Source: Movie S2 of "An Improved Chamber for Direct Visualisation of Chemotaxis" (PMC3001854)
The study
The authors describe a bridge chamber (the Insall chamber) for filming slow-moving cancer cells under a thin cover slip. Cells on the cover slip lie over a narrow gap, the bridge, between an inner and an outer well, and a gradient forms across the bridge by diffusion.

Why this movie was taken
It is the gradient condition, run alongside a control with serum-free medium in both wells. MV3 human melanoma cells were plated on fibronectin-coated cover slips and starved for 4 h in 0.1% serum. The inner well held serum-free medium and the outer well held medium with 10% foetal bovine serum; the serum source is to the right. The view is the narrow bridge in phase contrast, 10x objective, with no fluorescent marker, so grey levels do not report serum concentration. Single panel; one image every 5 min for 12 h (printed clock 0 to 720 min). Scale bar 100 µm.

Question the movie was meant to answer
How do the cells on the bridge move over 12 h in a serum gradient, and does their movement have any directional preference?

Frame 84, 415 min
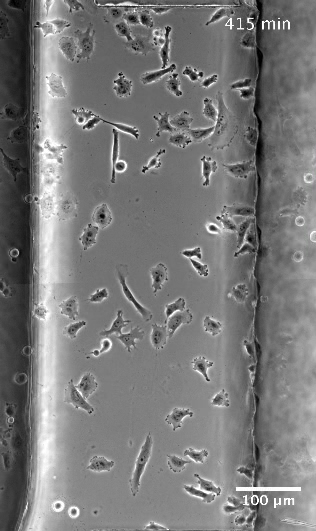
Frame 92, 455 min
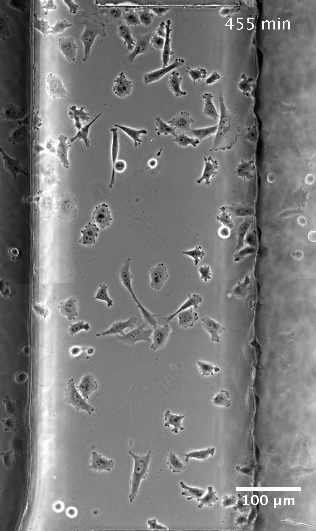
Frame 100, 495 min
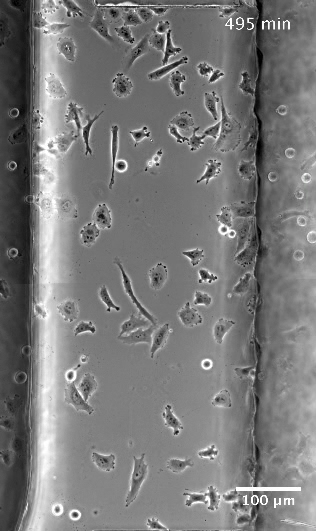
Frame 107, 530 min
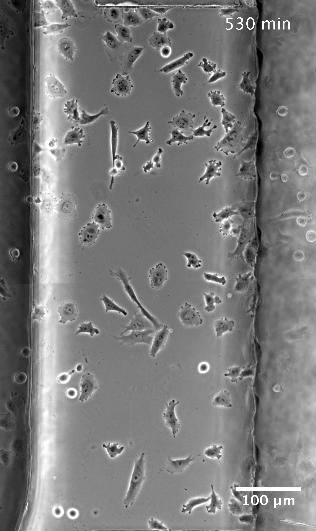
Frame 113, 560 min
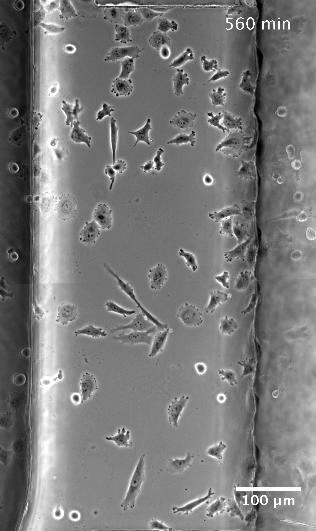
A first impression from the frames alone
A non-dividing, thin-necked bright cell travels away from serum far faster than the crawling cells, then disappears. The notes treat this cell as a failed division that pivots in place. Across the contact sheets it seems to relocate. It holds its place from about 300 to 410 min. It then shifts toward the serum-free well by roughly 100 µm by eye before it can no longer be found by 595 min. That is tens of µm/h, against a population drift of about 3 µm/h toward serum. The two bottom spheres stay fixed over the same period, which argues against bulk flow. A bright body joined by a neck to a lobe resembles stable-bleb or amoeboid melanoma shapes known from low adhesion or confinement. The cell may have left the fibronectin-dependent crawling mode and stopped reading serum. A dying, loosely tethered cell being passively displaced is the main alternative.

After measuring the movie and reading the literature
A rounded melanoma cell moves dragging a tail
One melanoma cell that had rounded up without making two spread daughters became a bright ball with a thin neck and small tail and travelled about 0.14 mm away from serum in three hours; of three such tailed balls in two movies, two moved steadily, one of these in the opposite direction without any serum, and whether the motion is active is untested.

What cannot be tested comes first: these are phase movies with no death dye, DNA, myosin or adhesion marker and no flow tracer. Whether this one cell is alive, mitotic or self-propelled is inference.

What is seen is one object throughout. It rounds at about 220 min, stays spherical for nearly an hour, and instead of making two spread daughters becomes a bright body joined by a neck to a small lobe. It creeps slightly towards serum for 90 min. The body then swings round the lobe, which acts as an anchor, and both travel left, down past a neighbour, and left again: 136 um net for the body in 3 h, 90 um for the lobe. In the run the body leads in 21 of 21 overlapping windows; in the swing it does not (38%). It does not vanish but crosses the bridge edge, where its outline stays visible to frame 144.

The speed claim shrinks. Over 75 min the cell (43 um/h midpoint, 58 body) is many times the median but about level with the fastest spread crawlers, 37-42 um/h.

Three tailed balls were found by eye in two movies: this one and two in the serum-free control. Two of three moved steadily; the control one went the other way at 33 um/h, then became two-bodied and gave two spread cells. The third moved at most 18 um/h and stayed round. So the shape needs no serum gradient and one of three is shown compatible with life, but two of three, this cell included, never re-spread in view. In the control the moving phase precedes the split, which fits prolonged mitosis better than failed division. Escape from serum is not supported by a single run.

Passive carriage remains a real rival. Most nearby spheres stayed or moved elsewhere, but one long-lived sphere shifted (-15,+23) um over 6 h, in the same quadrant, and spheres may be tethered.

I favour a living, weakly attached, amoeboid-like rounded cell with a sticky rear (0.55). The nearest work I opened describes leader-bleb melanoma cells and stable-bleb cells; both move under strong confinement and not on open fibronectin, whereas this gap is 20-30 um. What is left as new is rounding followed by tailed movement, in two cells. The source paper does not describe it; all its migration figures (4-7) were opened, and one outlying track in Fig 7F can be neither matched nor ruled out. A DNA marker, a death dye, tracer beads and a full count would decide.

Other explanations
1) Dying or loosely tethered cell carried passively: about 0.25. For: bright, round, never re-spreads, ends at a ledge beside other out-of-focus rings; one long-lived sphere (x123,y169) shifted (-15,+23) um over frames 70-145, the same quadrant as the target, though in 6 h; another at x232,y373 shifted (-22,+15). Against: the sphere beside the path (x71,y393) moved (+11,+11) over 107-145, the two bottom spheres 0-5 um over 64-145, the x53 two-lobed cell drifted right (+25,-18); bright objects over 104-119 moved (0,-2), (3,-2), (17,-22), (23,-14), (14,-29) um while the target went about (-57,+21) (this class also contains spread crawlers). Spheres may be tethered, so they are imperfect flow meters; local flow is not excluded. 2) Unequal or stalled division, two attached products tugging: about 0.15; could coexist with the best reading. For: two-lobed after rounding; delayed split in the control. Against: the lobe neither spreads nor separates in about 5 h. 3) Serum repulsion or attraction to the ledge: about 0.04; the only other moving tailed ball went the opposite way with no serum. 4) Identity swap or frame drift: <0.01.

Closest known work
Nearest opened: PMC4522647 (passages): confined A375 melanoma on uncoated glass under agar form a large bleb joined by a thin neck to a spherical body, moving about 1.15 um/min; on fibronectin they did not migrate. Same: melanoma, neck, bulbous front. Differs: strong non-adhesive confinement, no prior rounding event reported in the passages read, faster (here about 0.7 um/min). PMC4328143 (passages): zebrafish stable-bleb cells, pear shape, adhesion molecules at the rear, non-motile on unconfined fibronectin, ~17 um/min confined. PMC5906457 (passages): Src inhibition detaches melanoma cells from fibronectin; leader blebs under ~3 um confinement. PMC10165398 (passages): rounding after partial detachment versus mitosis; no tailed migration in the passages read. PMC4196730 (passages): same group's bridge assay; tracks end at mitotic rounding and post-mitotic cells avoided. Left as new: only the sequence of rounding, tailed ball, and slow translation on fibronectin in a loose gap, in 2 cells (1 per movie). Not found in a limited title-and-abstract search; PMC8423822, PMC9106588 and PMC10104879 seen as abstracts only.

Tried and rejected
Texture-segmentation speed survey: followed only 19 and 16 mostly still objects, missed the target; not used. Ring detector: first run printed nothing; second links through spread cells in places and its control listing is cut off; used for named spheres only. 'Disappears': rejected, crosses the ledge. 'Far faster than crawlers': weakened. 'Lobe leads': came out against, the lobe trails. S1 frame-39 dumbbell as a repeat of the run: rejected, it re-spreads. Not done: an exhaustive count of rounded cells entering this state, so no frequency is claimed.

